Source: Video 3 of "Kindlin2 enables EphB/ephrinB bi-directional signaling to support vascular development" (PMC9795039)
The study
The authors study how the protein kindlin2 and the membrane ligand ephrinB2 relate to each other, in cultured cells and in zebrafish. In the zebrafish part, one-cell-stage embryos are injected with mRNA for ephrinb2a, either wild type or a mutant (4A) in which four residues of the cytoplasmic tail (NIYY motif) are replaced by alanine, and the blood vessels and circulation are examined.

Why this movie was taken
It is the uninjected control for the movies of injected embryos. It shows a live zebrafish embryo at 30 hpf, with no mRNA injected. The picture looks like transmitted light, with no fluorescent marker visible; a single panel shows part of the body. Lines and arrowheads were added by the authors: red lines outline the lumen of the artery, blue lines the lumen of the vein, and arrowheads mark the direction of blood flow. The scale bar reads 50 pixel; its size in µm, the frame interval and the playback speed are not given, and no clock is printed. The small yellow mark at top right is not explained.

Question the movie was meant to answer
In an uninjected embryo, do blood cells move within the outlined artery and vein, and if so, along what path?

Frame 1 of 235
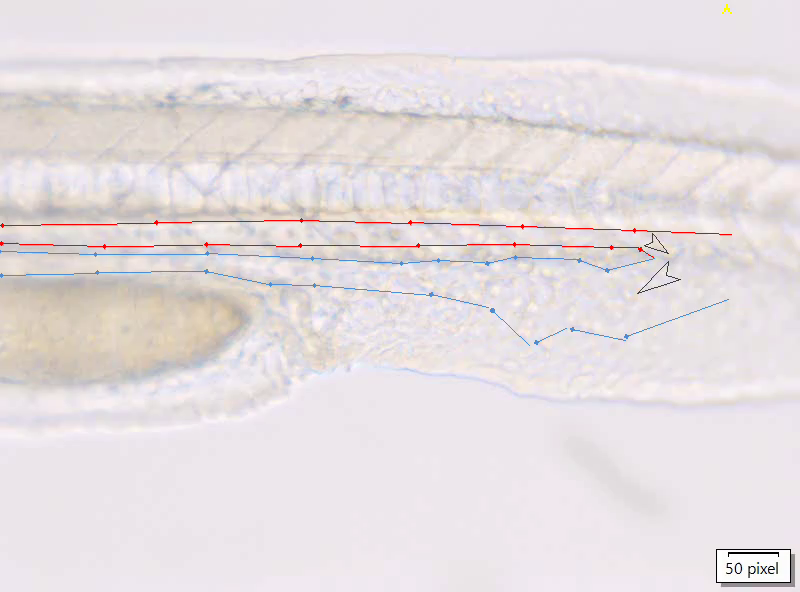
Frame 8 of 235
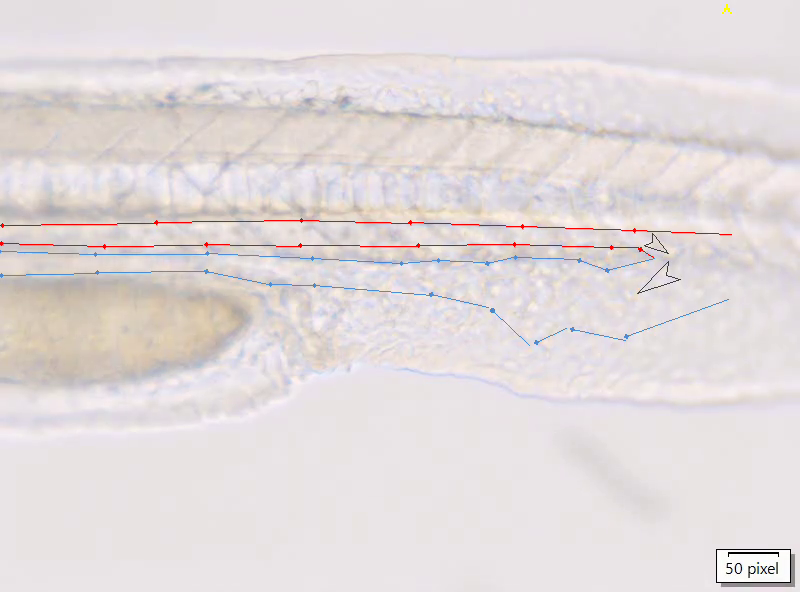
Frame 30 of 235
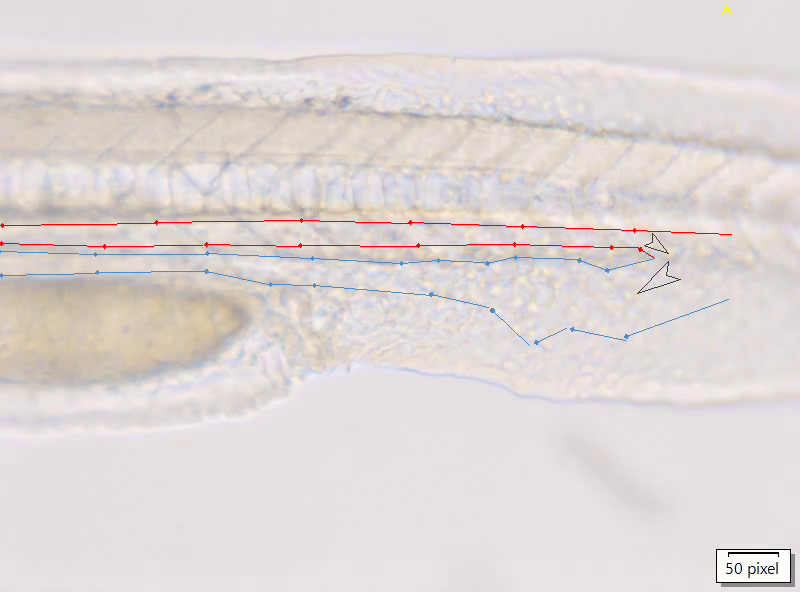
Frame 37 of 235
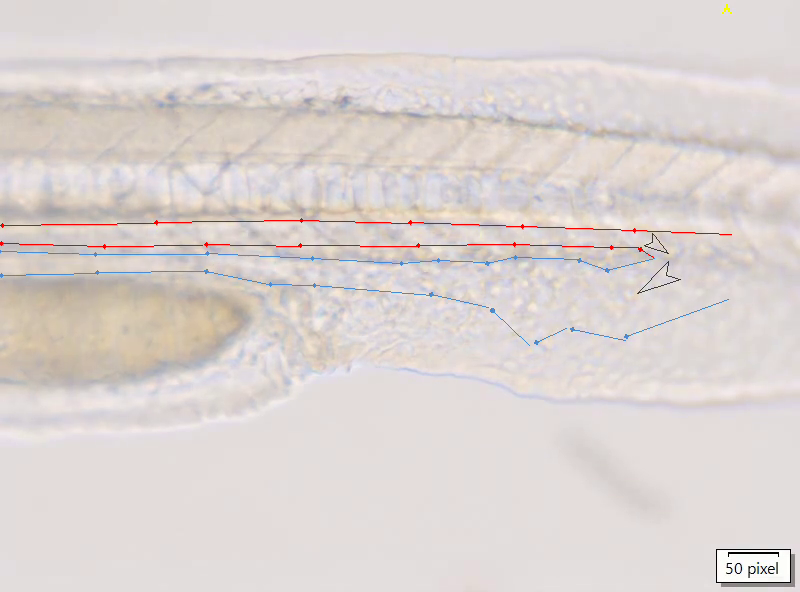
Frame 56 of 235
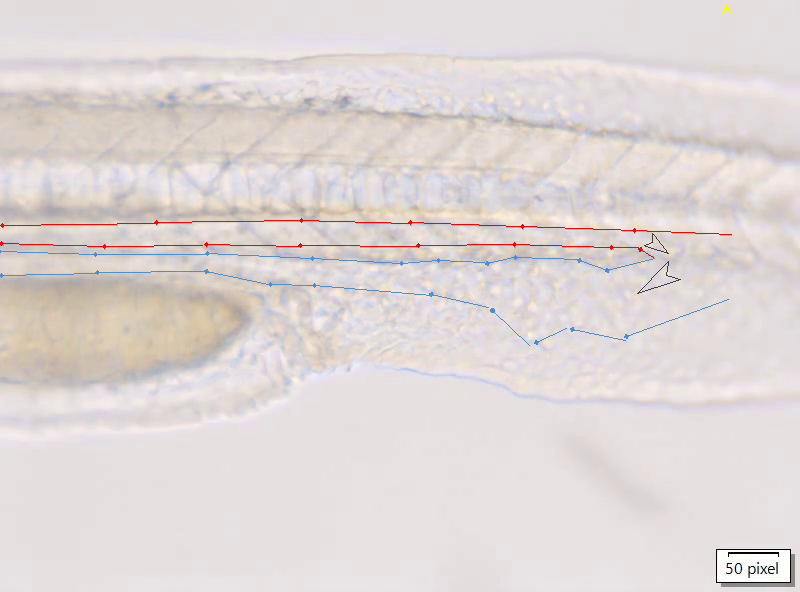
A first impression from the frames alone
A lone cell held at the venous wall lets go gradually and creeps headward with increasing speed. Seen in frames (tracked during the notes; hard to confirm in the contact sheets): one cell shifts only about one cell length in the first 170 frames while free cells pass at several lengths per frame. It then moves more than half a length by frame 189, nearly two by 206, one to two more by 219 and about four by 235, without reaching stream speed. Established: primitive red cells normally circulate freely, while primitive macrophages can adhere to and crawl on endothelium. Inference: a long hold followed by accelerating creep suggests sequential loss of tethers under shear, or a crawling leukocyte. The study concerns kindlin2, an integrin activator, so adhesion of a blood cell to the venous wall could matter to it, but this movie cannot identify the adhesion molecules.

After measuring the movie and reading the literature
One held blood cell slowly slips free
In one normal zebrafish embryo, a single cell sat almost still on the floor of the main vein while other blood cells rushed past, then slid away with the flow over the last third of the movie, at first slowly and then faster; why it was held and what kind of cell it was are unknown.

What cannot be tested comes first. This movie has no cell marker, no optical section and no frame interval, and a ten-frame compression cycle masks the heartbeat. It cannot say what the cell was, what held it, or whether its steps followed the pulse.

What is seen is one cell in one embryo. In kymographs of the ventral half of the vein, above the yolk extension, one dark profile stands as a nearly vertical line among a haze of fast cells. It moves about 7 px, less than its own width, in 160 frames, then about 100 px headward in the remaining 75. Its speed goes from 0.6 to 2.9 px per frame. The place it left brightens and stays bright. A continuous dark path through the last 75 frames beats all 100 frame-shuffled and all 100 block-shuffled versions, so it is not several cells passing one spot. It is the only slow trace in the outlined vessels.

Some measurements limit this. The speed drops to 2.2 after frame 220 and the trace nearly stops in the last six frames, where it may be lost. The exponential fit beats the two others tried but misplaces the resting position by 6 px. The mirrored-track control separates little. Venous stream speed is only weakly measured.

The release is best read as passive transport: it is downstream only and reaches several per cent of stream speed, far above crawling (established knowledge). The hold needs an attachment or a pocket. The cell sat beside a bend in the drawn vein floor, so lodging remains a serious rival to adhesion. Loss of tethers one by one is inference. The link to kindlin2 in the held cell is weak, since the paper says kindlin2 is broadly expressed except in blood cells.

The whole sequence appears in 0 of 3 other testable movies. The 4A tail movie has about four slow or arrested profiles, but none holds and then speeds away in the same manner; the 4A trunk and shunt movies show none. With one embryo per movie, treatments cannot be compared.

The paper calls this movie a normal loop, and Fig 5 shows vessel shapes, not blood cells. The nearest opened paper shows a red cell at 32 hpf attaching to the wall of the caudal vein plexus and then rolling, over tens of milliseconds. What is left is a longer, more gradual single example: real, but ordinary in kind.

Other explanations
1. Cell lodged in a recess or at the bend of the vein floor, then washed out without adhesion molecules (about 28%). For: the hold is 5-15 px from the bend in the drawn ventral outline at x=207. Against: slow motion lasts about 100 px beyond the bend, where a freed cell should join the stream quickly. 2. Crawling leukocyte or macrophage during the release (about 6%; a leukocyte being dragged is not excluded). For: clinging. Against: final speed, downstream only. The planned test against the heartbeat could not be run. 3. Different cells joined, or a codec artefact (about 3%). For: frames near-repeat every 10, the mirrored null is weak and the last six frames are uncertain. Against: continuous raw trace, shuffles, lasting brightening of the vacated spot. 4. Cell outside the lumen (about 3%): no optical section; it does travel about 100 px inside the outline. Kindlin2 acting in the held cell is disfavoured: the paper says kindlin2 is broadly expressed except in blood cells.

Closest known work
Nearest: PMC5054008 (passages opened): living zebrafish, caudal vein plexus, 32 hpf; one red cell shows attachment to the vascular wall and its subsequent rolling, and another hangs on a pillar before flowing away. Same: stage, venous side, attach-then-roll. Differs: tabulated over 40 ms or less, in the plexus, bounce-back wall in the model. Left as new: only the long hold and the gradual release of one cell in the posterior cardinal vein. PMC8453019 (passages opened): neutrophil capture, rolling, arrest and crawling, CD18 in 3-5 dpf zebrafish; different age and cell. PMC8222393 (passages opened): arrest of injected tumour cells at 48 hpf; different cells. PMC7013535 (not opened, search listing only): catch-bond rolling model. Lead from memory only, not found by search: ADAM8-dependent release of erythroid cells at the onset of zebrafish circulation (Iida et al. 2010).

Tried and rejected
Image drift: none in the main movie. Heartbeat-locked steps: cannot be tested; the spectrum holds only the 10-frame cycle and its harmonics. Frame-to-frame shift of free venous cells: unresolved apart from a weak bump at 40-45 px/frame. Lift from the wall as cause of acceleration: no steady trend. Mirrored-track null: weak (-5.02 against -5.77), because the stationary phase scores well either way. V1: not registered or tested after viewing. Dwell compared between uninjected and injected embryos: not attempted, one embryo per movie, different regions and focus.

